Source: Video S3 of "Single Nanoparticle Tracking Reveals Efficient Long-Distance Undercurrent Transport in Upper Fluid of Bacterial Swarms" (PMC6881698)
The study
The authors add small tracer particles to the thin layer of viscous fluid around swarming Bacillus subtilis (wild-type strain 3610) on wet agar and track single particles to study the fluid. Their main tracers are 40 × 84 nm gold nanorods.

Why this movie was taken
It is a control with a different tracer, 0.5 µm diameter polystyrene microbeads, which are less dense than the gold particles. The paper's imaging setup is an inverted darkfield microscope with a 20X long working distance objective and a colour camera, viewing the cell monolayer near the swarm edge. No fluorescent label is described; the rods are bacteria, and the small bright spots are presumably the tracers. Single panel, 500 frames, no printed clock; the time per frame is not stated for this movie. Scale bar 5 µm (white, lower right), if this is Video S3.

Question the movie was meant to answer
How do tracers of this size and density behave in a bacterial swarm, and how does any movement of theirs relate to that of the cells?

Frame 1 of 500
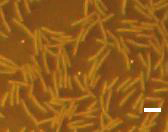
A swarm of *Bacillus subtilis* is spread as a monolayer through a thin fluid film on agar. From other work, swarming cells of this strain carry many flagella over the cell body, which bundle to push the rod forward, and they secrete surfactin, which lowers surface tension and helps the film spread. Each swimmer drags fluid along and collides with its neighbours, so crowded rods tend to align into short-lived rafts and swirls.

Here the rods, mostly about 4-7 µm long if the bar is 5 µm, lie side by side in small groups whose orientations change over a few cell lengths. This is local order without a common direction, as expected of a swarm, though one frame cannot show who is moving. The flagella are not resolved. The layer is crowded but not packed, and cell-free pools of fluid remain between the groups.

Three bright spots, presumably the 0.5 µm beads, appear in these pools, one close beside a rod. The authors report that such beads float at the air/liquid surface, but this view from below does not resolve height. Beads have no motor, so any displacement must come from thermal motion, fluid stirred by flagella, or direct contact with cells. The test is whether they stay put, jitter, or are carried with nearby rods; a bead stuck to the agar or held in an unmoving surface film would stay still as cells pass.

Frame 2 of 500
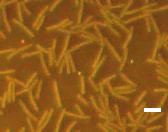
The swarm has rearranged while the beads have not moved. Almost no rod is where it was: the stack of parallel cells near the left bead is gone, and fluid pools have closed and reopened elsewhere. This is far more change than one ordinary frame step gives in this movie; it matches roughly 20-40 steps, so the first frame was probably taken well before the second. The change therefore shows that the cells are motile, but not how fast they swim. A few rods toward the upper left appear in nearly the same places in both frames, so some cells were probably resting across the gap.

All three beads hold their places to within about 0.1 µm, close to the position error. The rod beside the right-hand bead has gone without taking it, so that bead was not attached to the cell.

Beads suspended among the cells should be advected by flagellar flow, so these are probably held outside the layer the cells stir: in the surface film, where the authors place them, or on the agar. Floating alone would not guarantee stillness. The upper surface of an *E. coli* swarm is reported as stationary, but particles on *B. subtilis* swarms can move (PMC4613199).

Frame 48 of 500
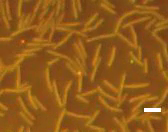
Swimming cells now cross the bead sites without moving the beads. Between consecutive frames the faster rods advance about 0.5 µm, whereas each bead stays within about 0.1 µm of its place. One rod lies right across the left bead for many frames; other rods and small rafts pass over it, then clear it, and the bead reappears at its original position. A raft also reaches the central bead without shifting it. Such overlap suggests that beads and cells lie at slightly different heights, as expected if the beads float at the film surface, so apparent contact need not be real pushing. In a different swarming species, *Serratia*, cells keep away from the surfactant-laden air surface (PMC6202419).

The swarm is also more mixed than it first seemed. Several rods below the central bead have stayed nearly in place throughout while neighbours swim past, and two cells that stopped near the right bead midway have remained there. By contrast, the stalled cells noted earlier toward the upper left have been replaced by a moving raft. Stalling can therefore be brief or persistent. Persistent cells are probably stuck to the agar or have inactive flagella, which are not resolved here.

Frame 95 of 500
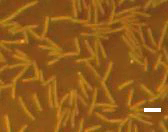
The beads remain immobile while cells exchange between swimming and rest around them. A rod arrives at the left bead and stays for the latter half of the interval with its pole at it, yet the bead does not shift. The cell may simply have stalled there, or it may lie at a different height and not touch the bead at all. A small group of parallel cells likewise pauses below the central bead, then disperses without taking it along.

Rest is long for some cells and short for others. Below and to the left of the central bead, a long upright rod and a forked pair have kept their places since the start of the movie while rafts swept against them. Rods that lay nearer the bead have gone, and a lone rod between the central and right beads held still for most of the interval before leaving its place. Other cells have settled in the upper left, while the pair beside the right bead remains. Cells probably rest where the thin film presses them onto agar and restart when neighbours push or wet them, though flagellar pauses could look the same.

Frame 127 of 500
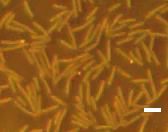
Swimming cells have gathered into a stream of aligned rafts, which advances from the upper right to the central bead and then fans out into smaller groups. Crowding by collisions probably aligns the rods, and hydrodynamic coupling may help them keep moving together; the rafts last only part of this interval. The tightest raft presses close around the central bead, yet all three beads keep their positions. The flow around moving rafts therefore does not carry them, whether the beads float above the cells or are held below.

Rest also ends where traffic arrives. A lone rod toward the lower left stays put until a fan of cells reaches it, and the long rod or end-to-end pair in the upper left leaves late on. This fits release by neighbours, though spontaneous restarting is possible. The rod touching the left bead remains throughout while others draw alongside, so it is more likely stalled or held than pushing hard.

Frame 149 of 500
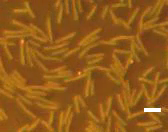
Swimming cells now turn together: short rafts run leftward above the pool between the left and central beads, while those below it curve from downward to rightward travel. The lower raft enters from the left and reaches the central bead, with a second group swinging in behind it. This is a partial counter-clockwise swirl, larger than any one raft. Collisions and flagellar flow probably steer neighbouring rafts into line, and stationary cells may deflect them, though these frames cannot separate those causes.

Swimming and rest coexist within a few cell lengths. A pair just below and to the right of the central bead holds its place for most of the interval, as does a small fan farther right, so these cells are not being carried by the moving rafts.

All three beads stay fixed. The rod long pressed to the left bead has gone, and another now touches it from below, so that earlier contact was a reversible stall. The swirl would carry beads suspended among the cells, which again suggests that these lie outside the stirred layer.

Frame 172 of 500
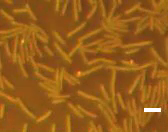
The swarm is sorting into moving streams and resting clusters. The lower arm of the swirl carries its rafts past the central bead toward the lower right, spreading as they go and leaving a cell-free pool at the lower left. The pair just below the central bead tilts and leaves as a raft crosses it, and the small fan farther right later gives way to a row of parallel rods. This fits release by contact or flow from neighbours, though spontaneous restarting remains possible.

Other cells settle. A fan of rods builds around the left bead and largely persists, probably because arriving swimmers jam against resting neighbours or are held by the thin film. Late on, one rod rests with its pole at the central bead, and another stands nearly still to its right.

The beads stay put as a raft slides just beneath the right one and rods lie across the central one, so the cells' stirring still produces no visible transport.

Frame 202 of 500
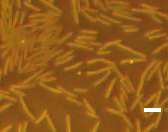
A resting cluster has become a trap for swimmers. Aligned rafts travel leftward above the central bead, run into the fan around the left bead and join it, while more rods enter from the upper left. The fan becomes a dense, splayed crowd, and the space behind the rafts thins out. Cells probably slow on meeting blocked neighbours, so arrivals outpace departures; convergent fluid flow could add to this. Whether this jam lasts is not yet clear.

Smaller resting groups also build up. A bent rod or end-to-end pair between the central and right beads holds its place throughout, and other rods settle near it. A few cells at the lower left barely move either, whereas the parallel row at the lower right breaks into differently oriented groups.

The rod touching the central bead backs off about 2 µm and stops, leaving the bead behind. Neither this withdrawal, the crowding at the left bead, nor a rod lying across the right bead displaces them. The rod across the right bead again shows cells and beads overlapping in projection, so they probably lie at different heights.

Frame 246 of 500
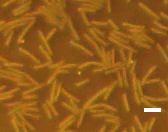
The jam around the left bead turns out to be short-lived. By about frame 220 the dense, splayed crowd has split: one part moves up toward the upper edge, where it stays crowded, and rafts leave the other part toward the lower left. Only scattered rods and small rafts remain near the bead. A second crowd then forms toward the lower left and loosens into rafts too; some of its cells may have come from the first, though individual rods cannot be traced. Earlier I called the first jam a trap, but departures soon outpaced arrivals, perhaps once blocked cells realigned and found open fluid.

The resting group between the central and right beads is more durable: its bent rod or pair shifts only slightly leftward while other cells join. A short rod below the central bead pivots almost in place with no visible neighbour touching it. Local flow or weak flagellar thrust could turn a loosely held cell this way. The long-resting rods at the lower left are absorbed once the new crowd reaches them.

The beads show no clear displacement as crowds build and disperse, so these swings in local cell density do not free them.

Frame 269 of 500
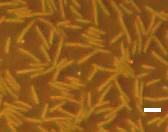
Motile rafts and resting cells now separate within a few cell lengths. Around the left bead, about five cells keep nearly the same positions and angles throughout, including the rod whose pole rests beside the bead; one short neighbour only tilts. They are probably pressed to the agar or have weak flagellar thrust, and no raft sweeps through them. The jam there dispersed, but it left a lasting resting cluster.

Between the central and right beads, the fan beside the bent rod breaks open early as rafts arrive from above, so that group was less durable than I suggested. Later, rods turn downward and to the right and converge into a dense crowd against the right bead, probably because blocked leaders slow those behind. Individual cells there cannot be resolved, so overlap and tight packing look alike.

A rod also reaches the central bead pole-first, then leaves, and rods partly cover the right bead for a few frames near frame 256. Both beads stay put, so neither contact nor cells crossing at another height transports them.

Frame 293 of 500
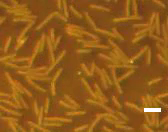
Swimming cells jam, release and jam again at the same place beside the right bead. The dense crowd opens within about four frames, and an aligned raft leaves downward, fanning out below. A second raft, which had gathered above the central bead, then travels rightward and downward and packs against the same bead by the end. A small bracket of rods below and left of the bead largely persists from soon after the first release. These stalled cells may block or steer arrivals, though swarm flow alone could bring rafts back here.

Around the left bead, the resting group held its angles for about half the interval, then several rods tilted or were replaced, so "lasting" was too strong. Meanwhile a short rod settles about 2 µm from the central bead and stays, showing that new rest sites form as others dissolve.

All three beads keep their positions, even with repeated crowding at the right one, so dense packing around a bead does not couple it to the cells.

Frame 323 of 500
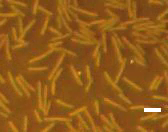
The swarm forms its next jam in open fluid, so a stalled obstacle is not required. The raft packed against the right bead opens within about five frames, and the bracket of rods below it breaks up soon after. Another aligned raft then moves rightward above the beads and compresses into a tight clump about 10 µm from the right bead, with a cell-free pool just ahead. Within five more frames it splays downward and to the right. This weakens my suggestion that the bracket caused the repeated crowding; converging swimmers probably pack together and then push apart, though cells overlapping in height could look the same.

Rest persists beside this traffic: the bent pair to the left of the central bead and a long rod toward the lower left barely move throughout. Another rod stops with its pole at the central bead, then lies alongside it.

The central and right beads stay put. The left bead does too until crossing rods obscure it at the end. Thus neither raft passage nor a rod resting beside a bead visibly transports it.

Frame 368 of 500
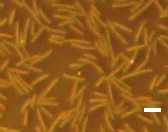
The swarm keeps recycling dense clumps into streams. The clump above the right bead splays downward within about eight frames, and aligned rods then form a band across the upper half, with one arm turning down to pack beside the right bead. Around frame 353 another dense crowd appears above and between the left and central beads, well away from any bead. It seems to travel rightward and then downward, shrinking as rods peel off. So a jam can move as a unit, probably because its cells stay aligned, though turnover of members could look the same.

Rest is also ending and persisting side by side. The bent pair left of the central bead finally breaks up late, while two parallel rods near the right margin stay almost unmoved. The rod beside the central bead swings gradually toward horizontal without dragging the bead.

The left bead reappears at its old position, so the crossing rods had only hidden it. All three remain fixed while the cells around them turn over.

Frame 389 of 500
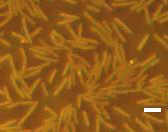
Converging swimmers have formed a longer-lived kind of jam. The clump above and between the central and right beads runs downward as an aligned raft and meets other rods arriving between the beads. By about frame 379 they form an aster-like crowd, with rods splayed around a dense core. Unlike the clumps that opened within a few frames, this one is still present ten frames later, its core drifting about 6-8 µm down and leftward. Rods pushing inward from several sides would largely cancel each other's thrust, leaving a slow net drift, though turnover of members or overlap in height could look similar.

A second crowd gathers near the right margin, and the resting pair there can no longer be distinguished. A group of near-horizontal rods above the central bead barely moves.

Rods fan around the central bead and absorb its neighbouring rod, yet all three beads keep their positions. Even convergent crowding does not transport them.

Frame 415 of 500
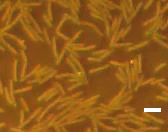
The aster-like jam outlasts the earlier clumps but finally turns into a stream. Its dense, splayed crowd drifts several micrometres down and leftward, slows after about frame 402, and is still compact at frame 411. By frame 415 it has opened into roughly parallel rafts slanting along the lower part of the field. Rods probably held one another by pushing inward until realignment let them slide out together, though turnover of members could look the same. A broad pool opens behind it.

The near-horizontal group above the central bead holds until about frame 398, then breaks up, while a lone short rod right of the right bead stays still from about then on.

A rod rests with its pole at the central bead from about frame 402 to 411, then backs off about 2 µm without taking it. Other rods converge there, and parallel cells line up around the right bead. All three beads keep their positions, the left one partly hidden by a rod.

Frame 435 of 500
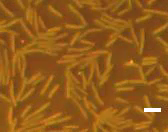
Swimming cells break up the stream along the lower field and pack into new crowds elsewhere. The parallel raft beside the right bead runs downward from about frame 418 and appears to feed a dense clump near the lower edge by frame 432, probably joined by rods fanning down from the central bead. Above and between the left and central beads, another aster-like crowd forms by frame 425. It drifts about 6-7 µm leftward while its rods become more nearly parallel, so it may be unjamming without the cells having to scatter, though turnover of members could look the same.

Braking is also visible: a few parallel rods glide rightward below the right bead, then barely move after frame 432. Another rod slides up to that bead by about frame 422, and one remains against it to the end.

Rods arch around the central bead, and the left bead emerges from beneath a rod. All three keep their positions.

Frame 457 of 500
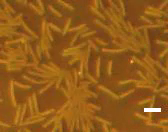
Converging swimmers turn the clump near the lower edge into a large aster below the central bead. Rods leaving the area around that bead run down into it from above, and others line up radially on its remaining sides. As it grows, its core drifts roughly 10 µm leftward and a few micrometres upward, slowing late. This probably reflects inward thrusts that nearly cancel, with arrivals outpacing departures, though turnover or overlap in height could shift the core too.

The aster-like crowd seen earlier loosens around the left bead as a separate jam packs at the left margin. Between about frames 450 and 457 that jam releases a raft rightward, which fans out against the new aster's upper side. Another raft descends from the upper edge to just above the right bead. One rod in the upper left stays in place throughout, unmoved by nearby traffic.

A rod keeps its pole at the central bead from about frame 439 to 450, then the contact loosens. The central and right beads stay put; rods partly hide the left one, with no clear displacement.

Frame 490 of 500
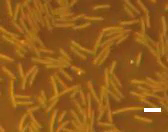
The swarm dissolves its large aster by splitting it into aligned rafts. The raft from the left joins by frame 463, and the dense core shifts a few micrometres up toward the central bead. By about frame 471 the splayed rods have sorted into two roughly parallel bundles. The right-hand one slides away up and to the right, between the central and right beads, at up to about 0.5 µm per frame; the left-hand one moves downward about 5 µm by frame 479 and fans apart near the lower edge. Opposing thrusts probably cancelled until alignment let each bundle leave along its own axis, though turnover or overlap in height could look similar. Meanwhile, another aster forms in the upper left by frame 473, drifts up and left, and likewise becomes a more parallel raft.

Some cells stay out of this cycle: one upright rod near the left margin barely moves throughout. Two short rods right of the central bead rest until about frame 468, then can no longer be distinguished as a raft moves through.

The aster presses around the central bead, and a rod later lies against it; another short rod glides down alongside the right bead without stopping. All three beads stay fixed.

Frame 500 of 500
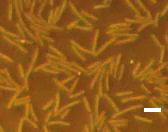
The swarm ends the movie still jamming and releasing. Upright rods below the central bead line up as a raft, move upward and, by frame 500, fan together between the central and right beads. In the upper left, a dense clump drifts about 5 µm leftward before splaying open, probably as its cells realign.

The short rod beside the right bead slides steadily past it, about 0.3 µm per frame, an ordinary pace for these cells; the bead is not dragged. A V-shaped pair above the central bead and a short rod near the lower edge barely move.

The central bead is briefly obscured by rods, then reappears in place, as do the others. Over 500 frames each bead stays within about 0.1 µm of its site apart from measurement scatter; none visibly shares the cells' motion or diffuses away. The authors report that these beads float at the air/liquid surface and are almost motionless. The stillness seen here fits that, if the surface film itself does not flow, but height is not resolved and beads held on the agar would look the same. They therefore say little about how beads suspended among the cells follow swarm flow.

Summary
*Bacillus subtilis* swims here as a crowded monolayer in a thin fluid film. From other work, flagellar bundles drive each rod, and collisions and shared flow align neighbours. From frame 2 on, the faster rods advance about 0.5 µm per frame; frame 1 is separated from frame 2 by an unrecorded gap and gives no speed. The swarm cycles between streaming and jamming: a partial swirl turns around frame 149, a splayed crowd packs against the right bead at frame 269, and it opens within about four frames. Longer-lived asters, with rods splayed around a dense core, appear around frames 379-411 and 457-471. They sort into more parallel rafts before dispersing, as at frame 415 and again at frames 471-479, when one aster splits into two rafts, probably because opposing thrusts cancel until the cells realign. New crowds are still forming at frame 500.

Some rods rest amid this traffic, from a few frames to more than a hundred, and many leave as rafts arrive. On average about a quarter of the cell-covered area is unchanged over five frames. All three beads keep their positions throughout, apart from moments when rods hide them. Times are in frames because the interval is not stated.

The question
The movie answers it for these beads: they are motionless to within about 0.1 µm for 500 frames while cells stream past, crowd around and cross their sites, so bead and cell movement are uncoupled here. The authors report that the polystyrene beads stay afloat on the air/liquid interface and are almost motionless. Rods crossing the bead sites without shifting them fit beads at another height than the cells, but the movie does not resolve height, and beads held on the agar would look the same. Floating alone would not explain stillness: the upper surface of an *E. coli* swarm is reported as stationary, whereas particles on *B. subtilis* swarms have been seen to move (PMC4613199), so the surface film here is probably not flowing. The spots are only presumed to be beads. With three immobile spots, the movie cannot show how beads suspended among the cells follow swarm flow, or separate the effects of size and density.

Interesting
1. Asters drift slowly and then realign into rafts (frames 379-415, 457-479). Opposed thrusts may jam cells until alignment frees them. I am moderately sure of the sequence but unsure of the cause, because membership may turn over. Sparse fluorescent labelling at higher frame rate would follow individual cells; straight-swimming or reversal mutants could test the role of turning.

2. Rods rest and restart beside moving rafts (frames 95-127, 149-172). Cells may be pinned by the thin film and released by neighbours, or may pause their flagella. I am confident of the resting, less so of contact-triggered release. Labelled flagella, varied agar wetness, and restart rates with and without contact would separate these.

3. Beads stay still while cells a micrometre or less away in projection stream past (for example frames 14-26, 158-163 and 256, when rods cross a bead). The surface film may be immobile, or the beads may be held on the agar. I am sure of the stillness, unsure of the cause. Focusing through the film to find bead height, and comparing beads at the surface with beads mixed among the cells, would separate these.

